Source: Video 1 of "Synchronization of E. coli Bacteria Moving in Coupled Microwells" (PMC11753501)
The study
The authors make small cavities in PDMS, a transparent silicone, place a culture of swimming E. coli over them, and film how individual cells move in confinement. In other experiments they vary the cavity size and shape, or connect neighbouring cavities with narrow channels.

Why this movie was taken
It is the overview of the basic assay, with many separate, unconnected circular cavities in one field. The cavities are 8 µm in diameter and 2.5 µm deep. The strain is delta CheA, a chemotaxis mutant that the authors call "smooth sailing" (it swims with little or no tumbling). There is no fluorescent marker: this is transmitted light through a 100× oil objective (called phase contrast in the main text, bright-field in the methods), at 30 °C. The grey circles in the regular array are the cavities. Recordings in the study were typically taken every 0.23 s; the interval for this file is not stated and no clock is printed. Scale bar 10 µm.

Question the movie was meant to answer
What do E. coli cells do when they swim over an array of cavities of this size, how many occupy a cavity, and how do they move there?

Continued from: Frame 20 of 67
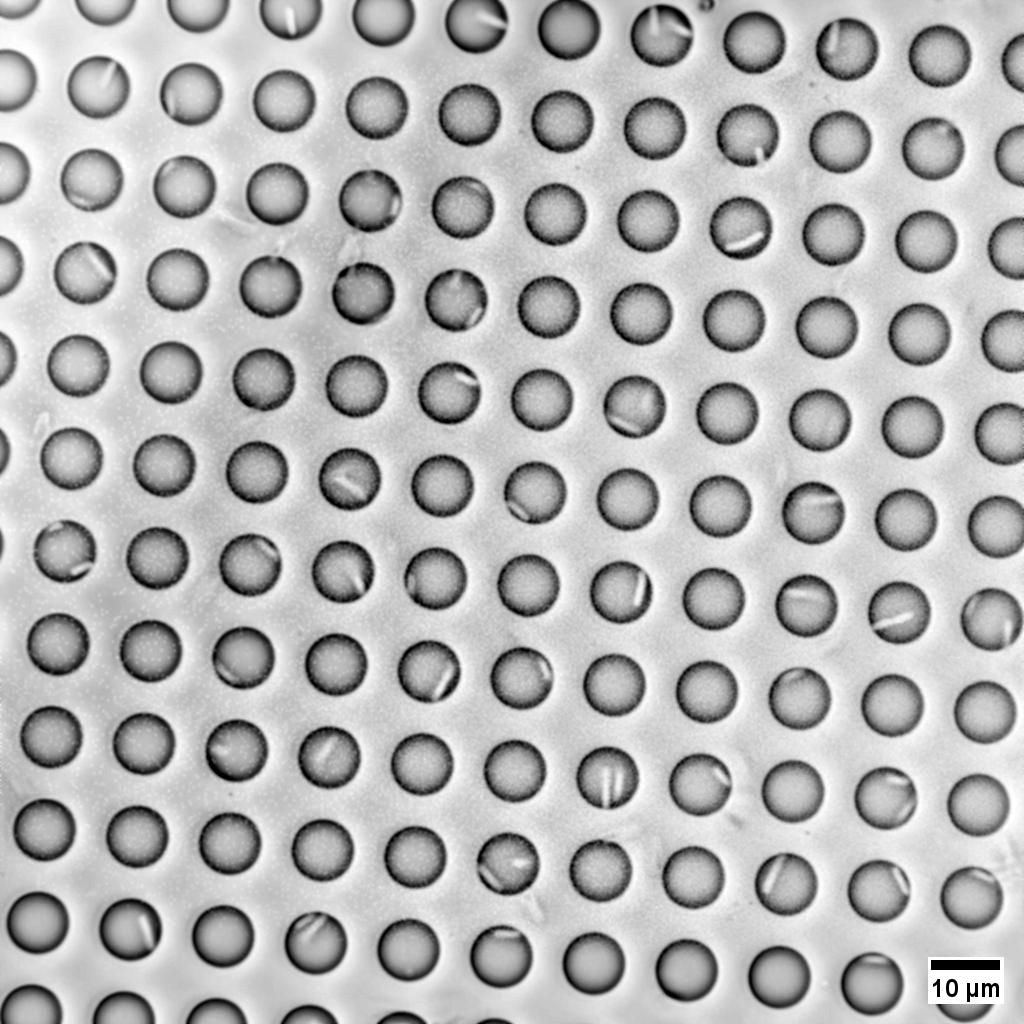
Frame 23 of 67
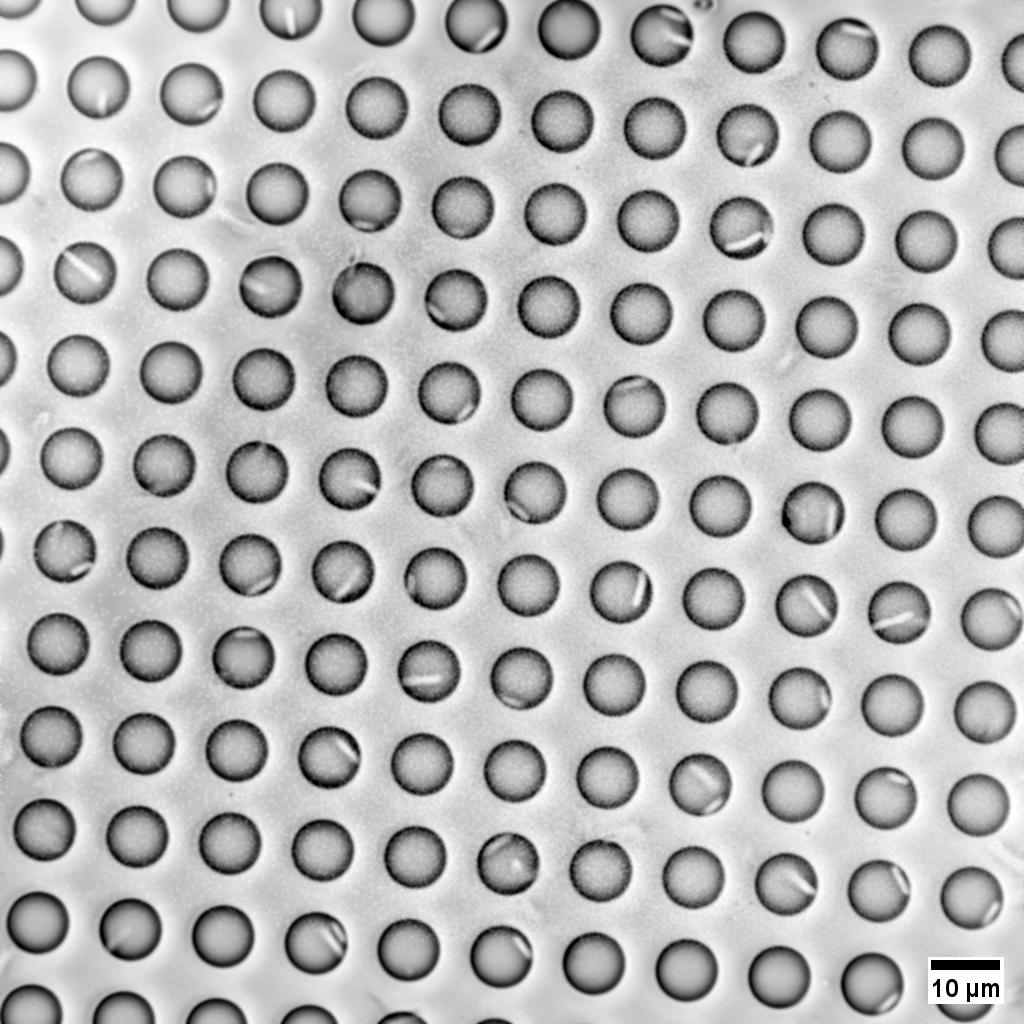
Clockwise circulation persists in most mobile CheA-less cells, but the two counterclockwise cases diverge. The one on the wall continues from the lower left through the bottom to the lower right, again about 35° per step, as regular as its clockwise neighbours, so the wall can guide a cell either way once it is set on that heading. The one that arrived counterclockwise leaves the upper right wall, heads up and left, and then lies across its cavity with one end at the upper left wall, its angle barely changing. It may have met the wall too steeply to slide, or partly stuck.

Entry can also lead straight across. One cell comes over a right rim, lies across the middle a frame later, then nears the left wall while turning clockwise. Others curve from the interior onto the wall, while one leaves the bottom wall and crosses the middle. Wall swimming is thus favoured but not permanent.

Wall speeds still differ: one runner goes from top to lower right while another only reaches the upper right. The two parallel newcomers are already gone, so double occupancy can be brief. Several adhered rods remain fixed.

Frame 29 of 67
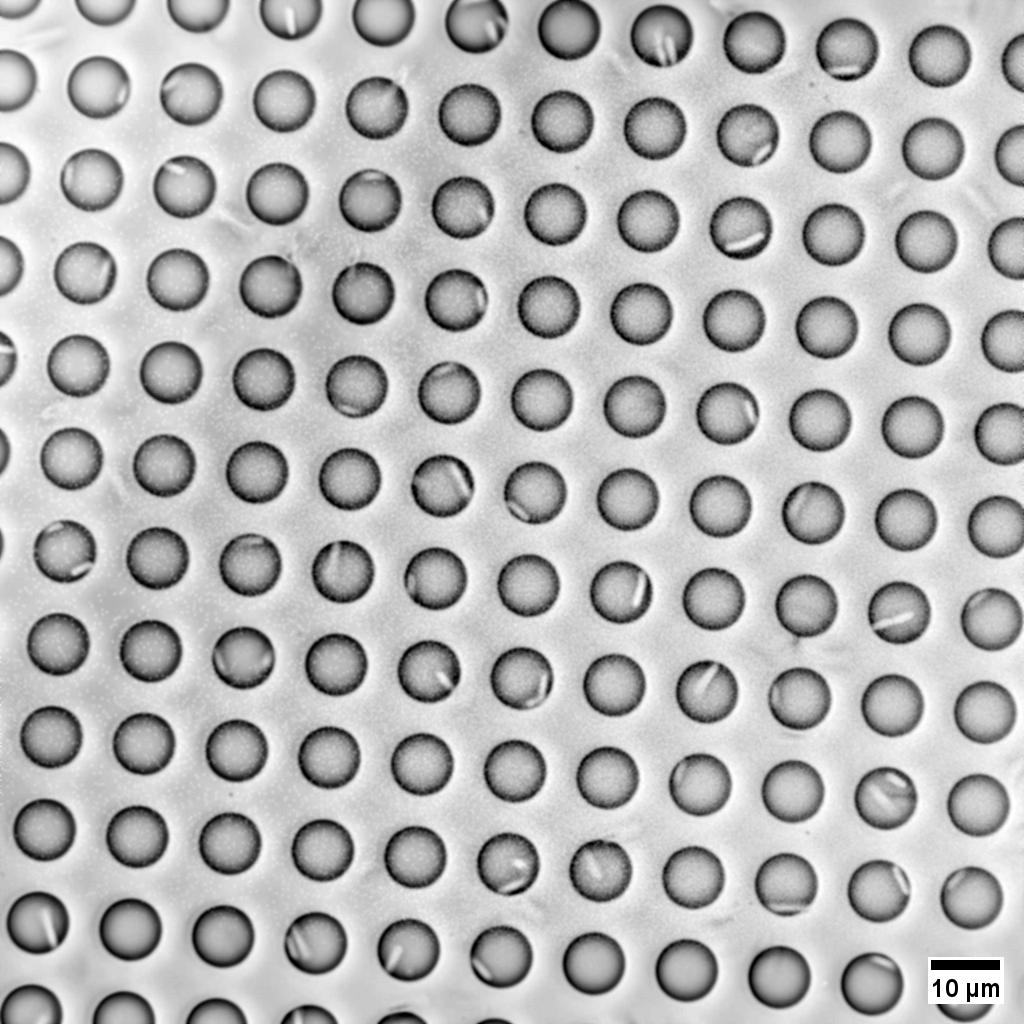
Some CheA-less cells have now held the clockwise wall path for about three laps, showing how persistently the wall and their turning bias hold them. In these six steps, two neighbours near the left of the array each sweep through roughly three quarters of the wall, while another nearby covers about half. Steady but different rates fit cell-to-cell differences in thrust or drag better than intermittent tumbling. Clockwise is not required for persistence: the counterclockwise wall-runner passes the right wall and top, closing its own full lap in about eleven steps.

Capture remains rapid. In an empty cavity, a compact dark spot appears near the centre, then a rod emerges at the right wall and runs clockwise to the bottom; the spot is probably the cell tilted end-on as it enters. Another cavity gains a cell that crosses the middle and leaves within a few frames.

The cell that had lain across its cavity after arriving counterclockwise was not firmly stuck: probably the same cell shifts to the right side while its axis turns counterclockwise, then lingers there. Adhered rods persist, and one cavity holding such a rod gains a second cell, so a stuck occupant does not block entry.

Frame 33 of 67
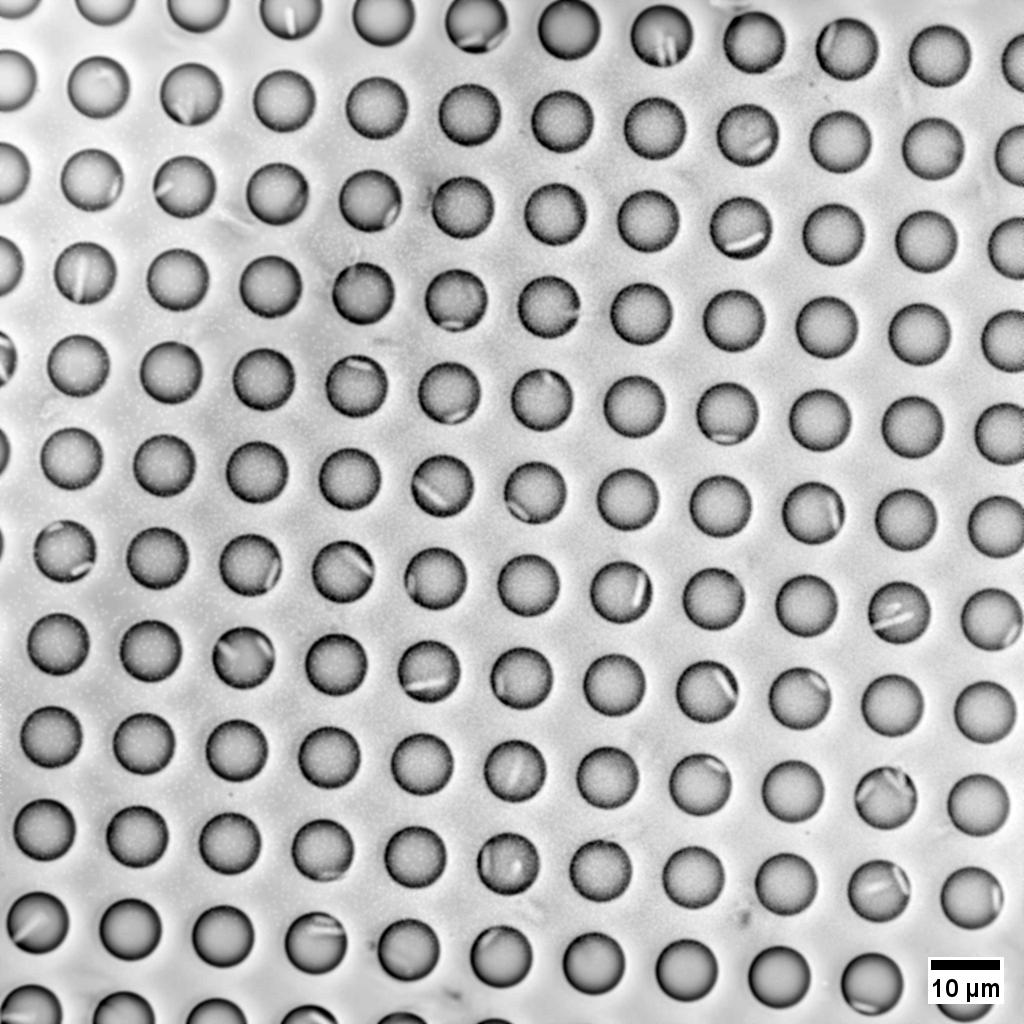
Most mobile CheA-less cells keep circling clockwise, and some that were angled into the wall now turn into the same motion. In two cavities, a rod pointing at the top or upper right swings its inner end clockwise until it lies along a chord at the upper right. The wall probably blocks its forward thrust while surface-induced turning rotates the body, so a steep approach can become circulation without a tumble. A long cell elsewhere sweeps from upper right to lower left as a chord, about 45° per step, its straight body unable to hug the curved wall.

The direction can also flip. A wall-runner that had circled clockwise for about three laps pauses at the top, then moves back counterclockwise to the left wall, probably a head-to-tail or body turn rather than motor switching.

Pace can vary within one cell: one wall-runner slows and stalls at the bottom, perhaps through brief sticking. A resident also keeps circling while a second cell crosses its cavity and probably leaves over the right rim. Beside an apparently fixed rod, a dark spot precedes a second rod, again consistent with end-on entry. Several other cavities empty while cells appear in others, so turnover continues.

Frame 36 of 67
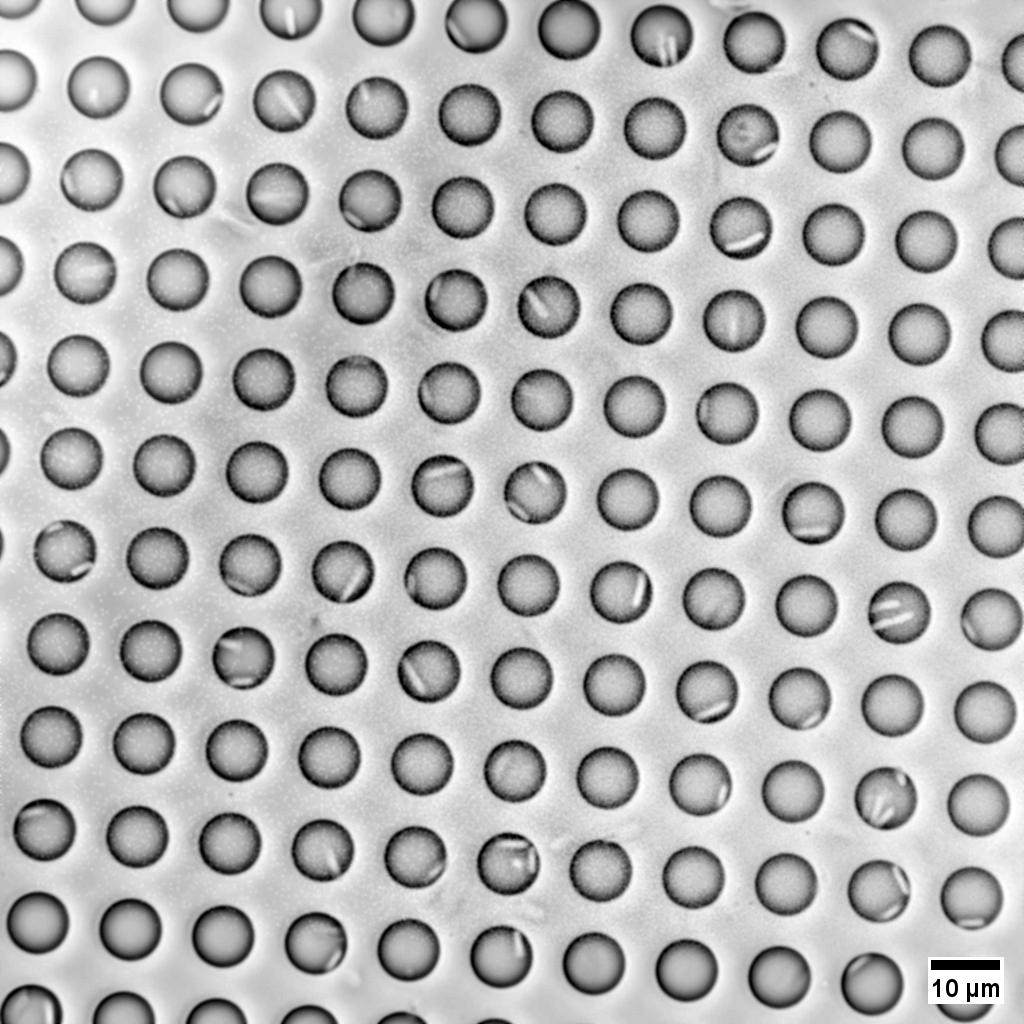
Occupied cavities can carry traffic as well as single circuits. Beside an apparently fixed rod, a second CheA-less cell runs clockwise from the upper right past the right wall to the bottom, so an immobile occupant leaves the route open. One cavity toward the lower right briefly holds four rods, then apparently three; 8 µm can fit them, but the crowd keeps rearranging.

Most runners remain clockwise. The long chord-like cells keep turning about 35–45° per step, one from the upper right to the lower right, another from the lower left to the top, so a straight body fits the circuit without hugging the wall.

Two former clockwise runners depart from this. The cell that backed up to the left wall is held there, then slides on to the lower left, still counterclockwise. Another has nosed into the top wall, and its body swings about 65° counterclockwise around the pinned end in two steps, turning it to face back the way it came. Entry still leads to turning: a cell crosses a right rim and rotates clockwise mid-cavity. Two other cavities hold visitors for only one or two frames.

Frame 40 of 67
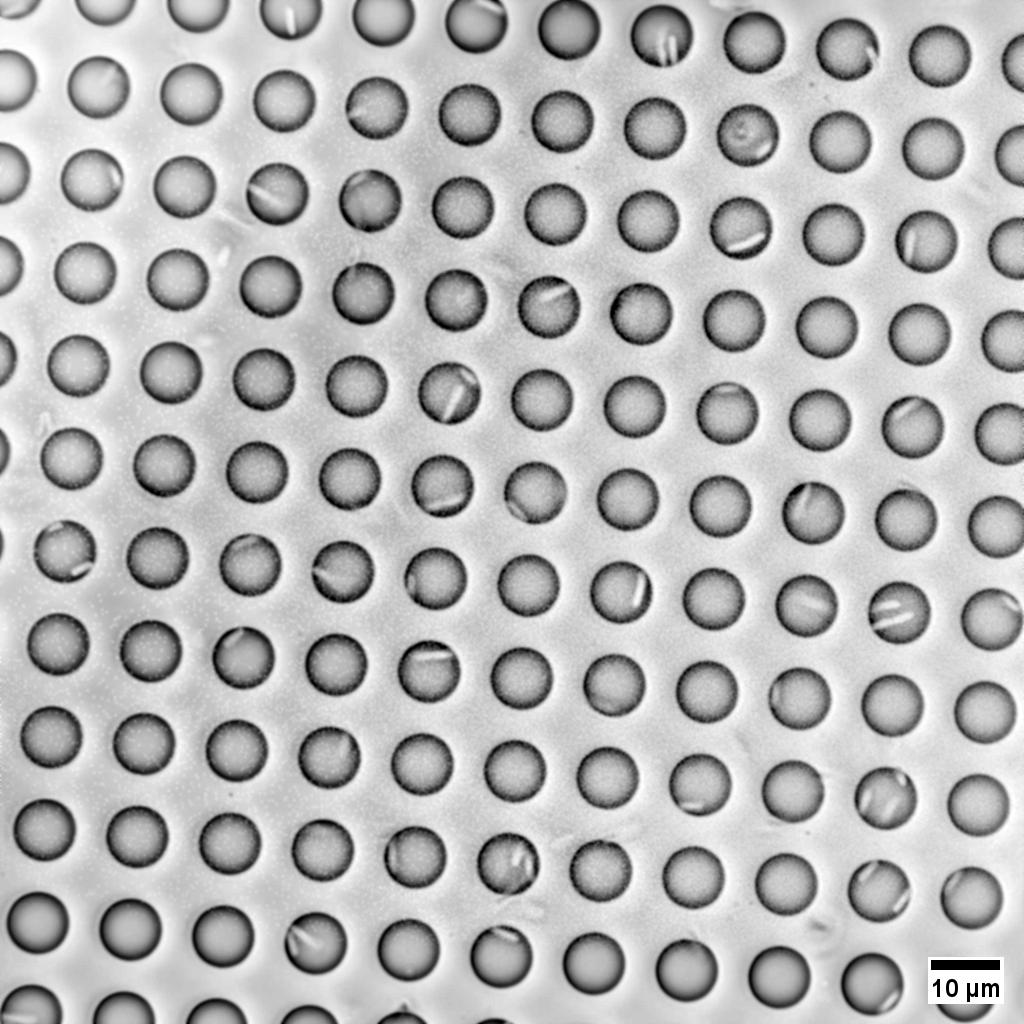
Most CheA-less cells keep the same turning bias whether they follow the wall, span a chord or point inward. One long cell sweeps from the top past the right wall to the bottom, about 45° per step, while wall-huggers pass from lower left to top. Nearby, a rod pointing from the upper left wall into the cavity turns clockwise by nearly 90°, its outer end travelling over the top to the upper right. The cell that swung round at the top wall now lies along the upper right and creeps back counterclockwise, so a pinned cell can restart in the opposite direction.

Arrest can end too. A cell that had stalled at an upper right wall for about fifteen frames moves off clockwise just after a newcomer slid past it; the contact may have freed it.

Wall contact is still lost at times: a runner climbs from left to top, tilts inward at the upper right, then fades into the interior. The cavity next to it gains company, and two cells there shift clockwise together. Elsewhere, a rim-straddling visitor lasts only two frames. The crowded cavity still holds apparently three rods, rearranged. Several adhered rods have not moved.

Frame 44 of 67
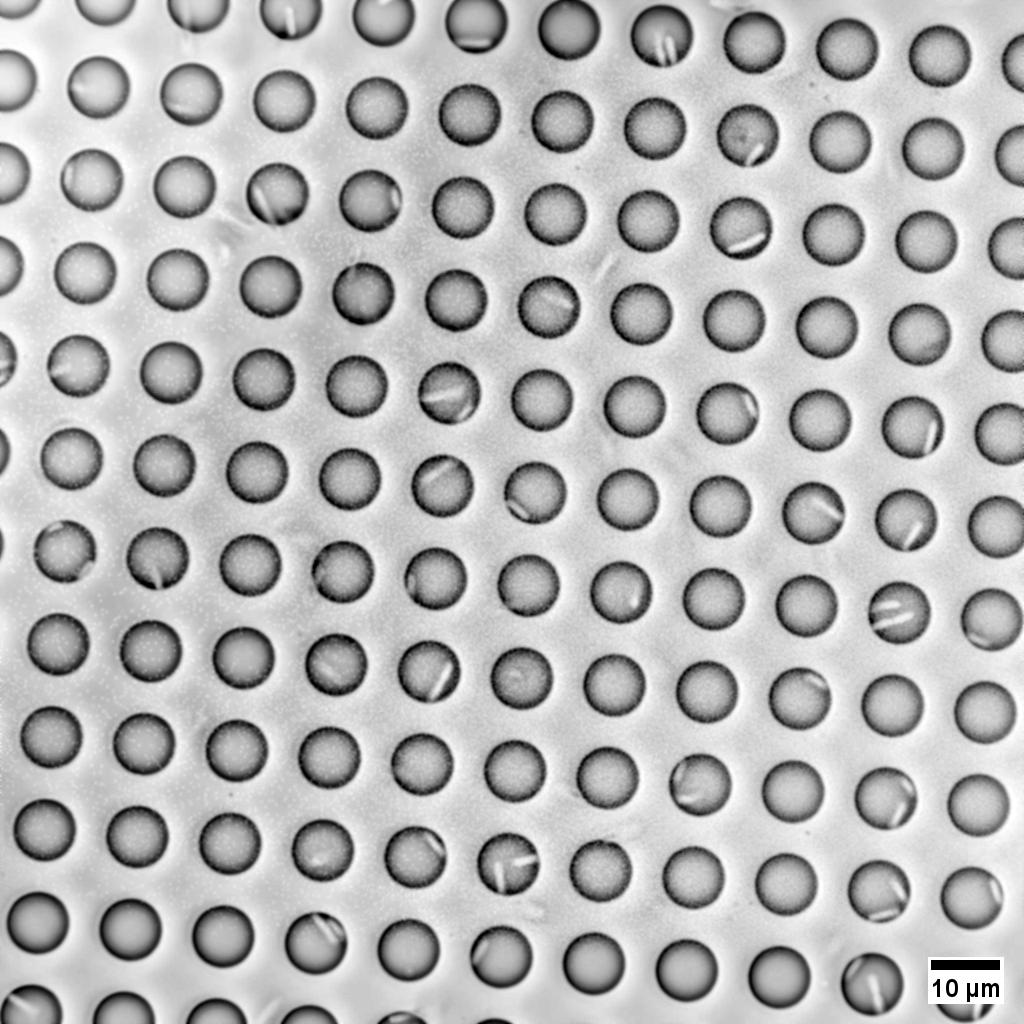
Most CheA-less cells keep circulating clockwise, even when two share a cavity in different poses. In one near the centre of the array, a rod spanning the interior swings its wall end from the bottom to the left while its partner runs from the upper right to the lower right. Both then barely advance for a step, possibly from contact or wall drag, though similar pauses occur alone. In two cavities nearby, lone cells sweep through well over 90°, one roughly 30° per step, the other faster.

The cell that had turned round against the top wall now runs freely the other way, from the top to the left at about 25° per step. Its earlier clockwise lap shows that one cell can circle in both directions.

Cells also disappear abruptly: wall-swimmers fade at the top or upper right, while another visitor lasts two frames. Close by, a rod crosses its cavity and then appears as a compact spot near the centre. This supports the end-on reading, but here tilting follows swimming, so the spot does not by itself mark entry.

The crowded cavity now holds apparently two rods. Elsewhere, two parallel rods have kept their places and angles, suggesting that both are adhered.

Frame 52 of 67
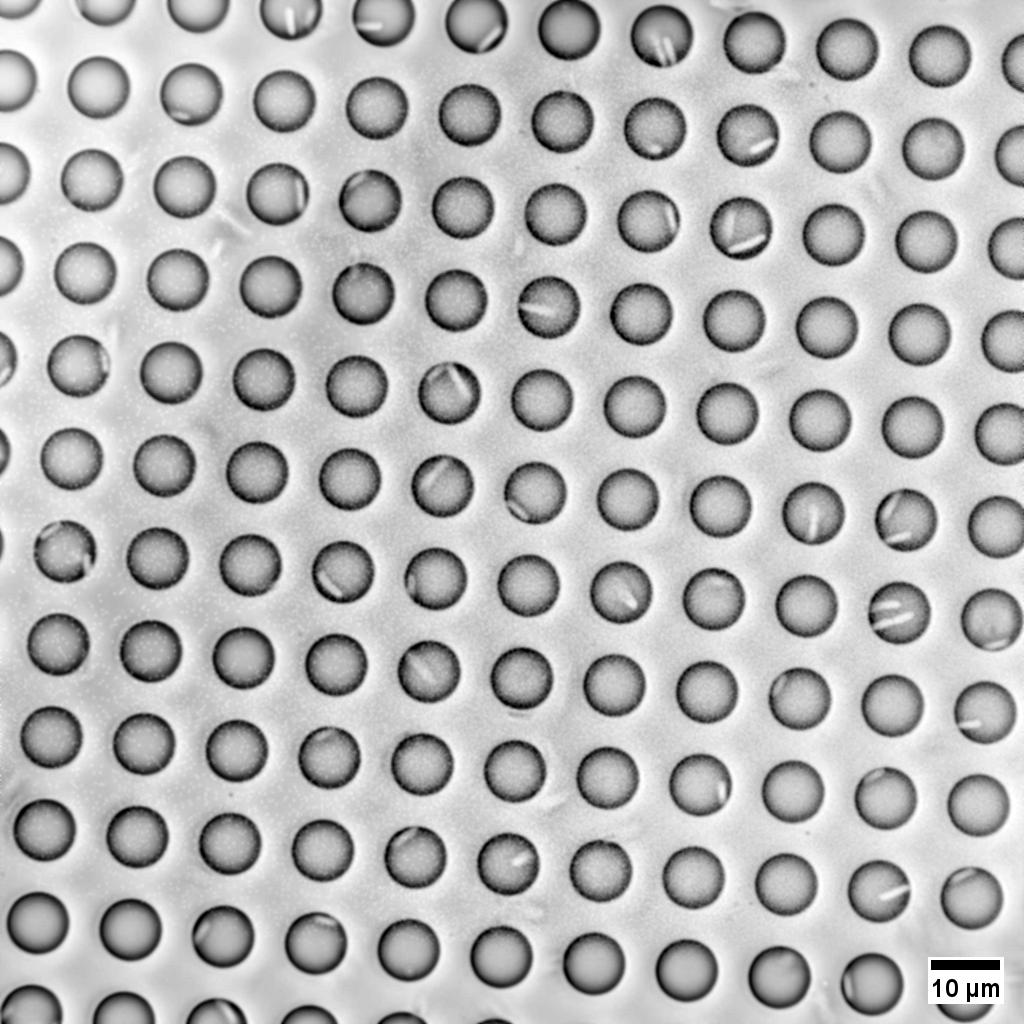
One long CheA-less cell shows how sustained the circuit can be. This chord-like rod near the centre of the array has circled since about frame 28 and is now late in its third lap, still about 43° per step. If the interval is 0.23 s, a lap takes roughly 1.9 s. Such steadiness fits motors that do not switch, with the wall and surface drag doing the steering.

A long run does not fix the direction, though. A wall-hugger near the left that had made more than four clockwise laps turns back at the top, runs counterclockwise to the lower left and is lost. The other reversed cell also continues counterclockwise to the bottom, then vanishes.

Two cells near the centre stay together and shift clockwise more slowly, so company need not end circulation. Another long runner goes from the right wall through the bottom to the left, then appears fainter across the middle, probably lifting.

A rod long fixed along the right wall has swung its upper end inward and holds the new angle, its lower right end still in place, as if attached by one pole. A clockwise runner reaches the upper left rim and vanishes, a brief visitor passes an adhered rod, and the parallel rods stay fixed.

